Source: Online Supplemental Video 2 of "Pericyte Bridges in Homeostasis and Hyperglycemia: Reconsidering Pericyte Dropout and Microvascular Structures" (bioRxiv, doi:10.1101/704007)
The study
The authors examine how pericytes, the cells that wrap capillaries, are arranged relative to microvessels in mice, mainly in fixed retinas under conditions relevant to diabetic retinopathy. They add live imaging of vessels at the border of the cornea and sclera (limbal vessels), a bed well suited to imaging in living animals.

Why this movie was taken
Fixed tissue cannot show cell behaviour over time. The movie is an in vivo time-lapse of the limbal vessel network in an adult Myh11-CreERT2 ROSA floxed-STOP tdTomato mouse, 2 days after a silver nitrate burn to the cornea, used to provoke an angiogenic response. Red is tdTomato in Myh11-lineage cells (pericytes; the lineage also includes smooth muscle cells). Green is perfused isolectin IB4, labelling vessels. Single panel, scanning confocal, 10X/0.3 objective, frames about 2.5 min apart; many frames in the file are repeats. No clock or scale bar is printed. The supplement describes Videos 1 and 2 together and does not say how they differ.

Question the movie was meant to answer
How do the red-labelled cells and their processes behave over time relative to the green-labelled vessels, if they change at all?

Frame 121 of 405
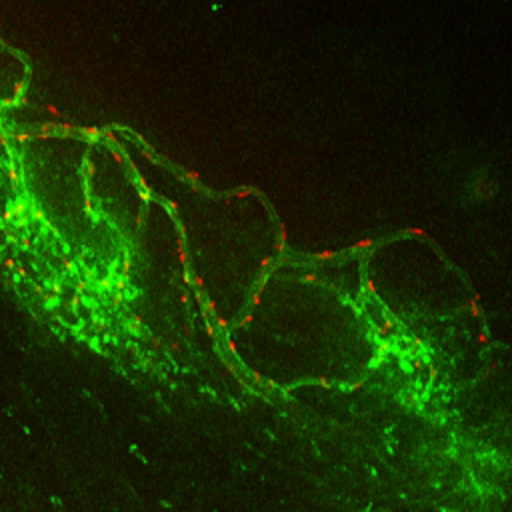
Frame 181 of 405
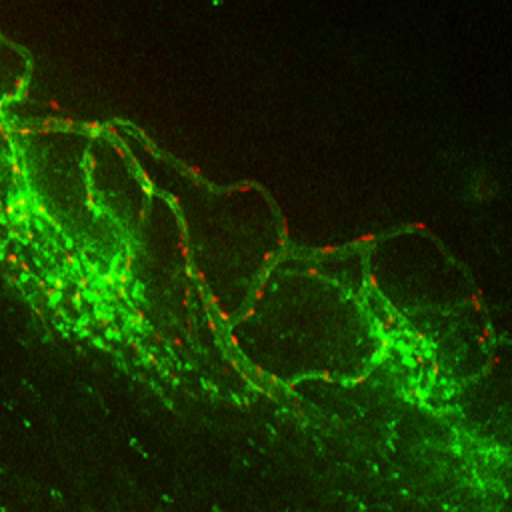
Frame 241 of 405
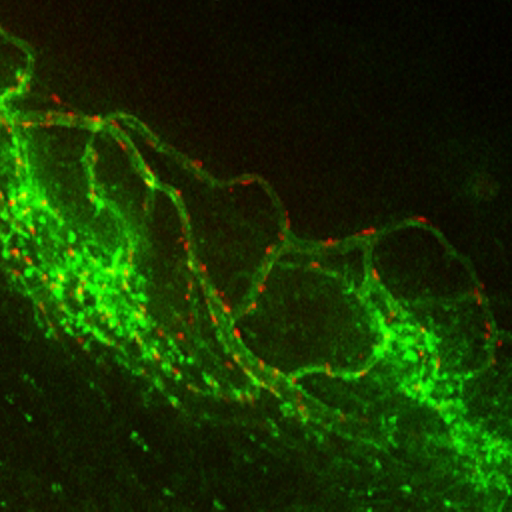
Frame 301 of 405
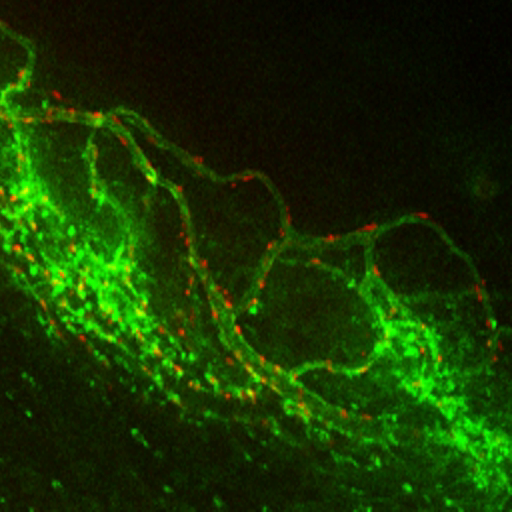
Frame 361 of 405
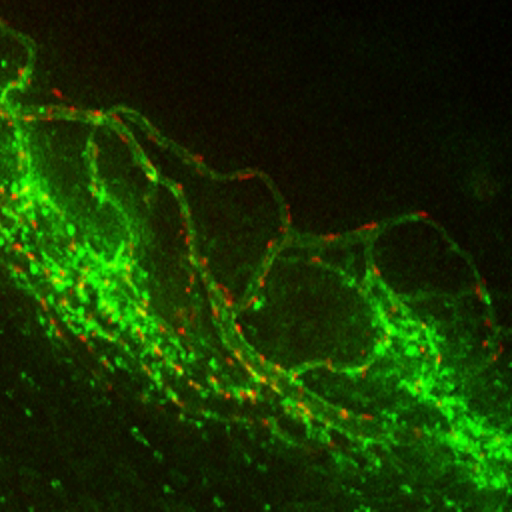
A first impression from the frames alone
Second lineage body slips down the inner wall, opposite to its neighbour on the outer wall. Frames show a small lineage body separating from the middle cell, swinging beneath it and ending about two body lengths down the inner wall. Over part of that time the outer-wall body moves up the loop. Opposite motion on one short segment argues against drift or a simple focal shift. Inference: the bend is a local zone of mural rearrangement, with two processes or cells exchanging territory. Unlike the outer body, this one does not return in the movie.

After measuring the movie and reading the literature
Vessel-wall cell body shifts beside its neighbour
At one bend of one mouse eye-surface vessel, two days after a corneal burn, a small red-labelled body separated from its neighbour and moved roughly 20 micrometres along the inside of the bend in about half an hour, while a second body on the outer side went briefly the other way and came back; without depth imaging, a focus effect cannot be fully ruled out.

The test that would decide this, imaging in depth, cannot be run: the movie has no z information. What follows concerns one event, at one bend, in one movie.

The first reader's observation holds. The file contains 27 distinct images and the tissue drifts about 20 px, so positions were measured against neighbouring cells. A small Myh11-lineage body, briefly double with the middle cell at frame 76, separates sideways at frame 136 by 7.6 px, swings beneath it, and by frame 301 lies about 20 px, roughly 19 micrometres, further down the concave side. It stays there. Spacing between the middle and upper cells varies by 2.2 px. The outer body climbs 12 px in about 7.5 minutes, then returns. Net motion is opposite only around frames 166-211; step by step the two are uncorrelated, 3 opposite and 3 the same.

Is it movement or focus? Two measurements count against movement. The inner body's offset follows the middle cell's fading (rho -0.81) and the tissue drift (r -0.95). Each of these trends in one direction, and their steps agree only weakly. Counting for movement: the body stays compact, reverses and steps sideways; the outer body does not follow the fading; and brightness change does not predict displacement across 136 bodies here or 222 in Video 1. Only 2 of 136 bodies are clean movers beyond 10 px, both at this bend. I put movement at about 60% and focus at about 25%.

The interpretation is only partly supported. Local displacement is seen. Exchange of territory is not: no swap is completed and the outer body goes back. That bends are special is untested; two bodies at one bend cannot show it, and Video 1's single clear mover leaves a straight stretch while its loop stays quiet. Cause is untested, as is whether the inner body is a whole cell, a swelling or a daughter; the pair's red signal is roughly conserved. A lectin-bright cell touches it, after separation began.

The source paper already reports lineage somas leaving vessels and one process extending, within minutes (Fig 7); Fig 7D is from this field at another branch. It gives no speeds, does not show this bend, and describes no focus control for live imaging. Opposite and reversible pericyte movement is known in cultured aortic sprouts (PMC6770602); adult brain pericytes shift process tips over days with fixed somata (PMC6057109). What remains new is one quantified extra example, partly along the wall. A z-stack time-lapse with sparse multicolour labels would settle it.

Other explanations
1. Changing focus slicing an oblique or curved cell (about 25%). FOR: M fades (amplitude 117-198 to 75-84), the lower cell brightens (40-73 to 107-137), new vessels enter view, and I's offset follows both trends. In raw coordinates I stays within y 332-344 while its vessel moves about 18 px, though raw x shifts 13 px. AGAINST: tests listed above. Not excluded.
2. One M cell splitting: retraction, bleb or division (about 10%). FOR: M plus I red is roughly conserved. AGAINST: two lobes at u5 re-merge. Untested: no nuclear label.
3. Rigid drift, eye rotation, channel error (under 3%). Removed by same-channel, neighbour-relative measurement.
4. Contact with or carriage by lectin-bright cells, or I being a non-mural motile cell (about 5%). FOR: I overlaps green at u13 and u18-21, a bright green cell passes at u18-22, and fainter green streaks lie on the limb near M at u8 and u12-13. AGAINST: separation at u9 precedes the bright cell. No immune marker, so untested.
5. Two bodies exchanging territory at a special bend: not supported. 0 of 1 swaps completed; O returns; steps uncorrelated, 3 opposite and 3 same. Bend against straight was not tested statistically: 2 clean movers, both at the same bend, in this movie; Video 1's mover leaves a straight stretch.

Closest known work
NEAREST: the source preprint 10.1101/704007 (opened): same bed, label and injury, lineage somas leaving vessels within minutes. Left as new: one unreported example at another bend, partly along the wall, with numbers.
PMC6770602 (passages opened): ex vivo aortic sprouts; pericytes move in bursts, independently of endothelium; daughters move in opposite directions and can reverse. Differs: ex vivo, growing sprouts, 30-min frames over 36 h. Opposite, reversible movement is thus already known there.
PMC6057109 (passages opened): adult brain pericytes push and pull process tips over days with somata fixed; developing zebrafish pericytes crawl along tubes. Differs in organ and timescale.
PMC6393549 (passages opened): Myh11-CreERT2 intravital limbal imaging after corneal burn; migration inferred from cell counts at days 3-21, no minute-scale tracks in the passages read.
PMC12321763 (passages opened): review citing Corliss 2020 for pericyte migration. That journal version was not opened.
PMC11709874 (opened): weekly brain imaging, no soma migration reported.
PMC9348820: seen in search lists only.

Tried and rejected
Whole-window phase correlation underestimated drift (3 px against about 20) and was replaced. Blocks 'upper-left' (NCC 0.38) and 'left lower dots' (0.25) failed and were not used. The '>10 px' list fell from 5 to 3 of 136 (Video 1: 4 to 2 of 222) with 3-image medians and inspection; the body near (204,89) and Video 1's (288,219) are blended or faint, not clean movers. Rejected: bend hotspot, territory swap, coordinated opposite motion, object fixed on the glass (raw x shifts 13 px). Seven searches found no report of paired opposite mural moves at a bend in adult vessels; openly licensed literature only. My first draft said eight searches; it is seven.

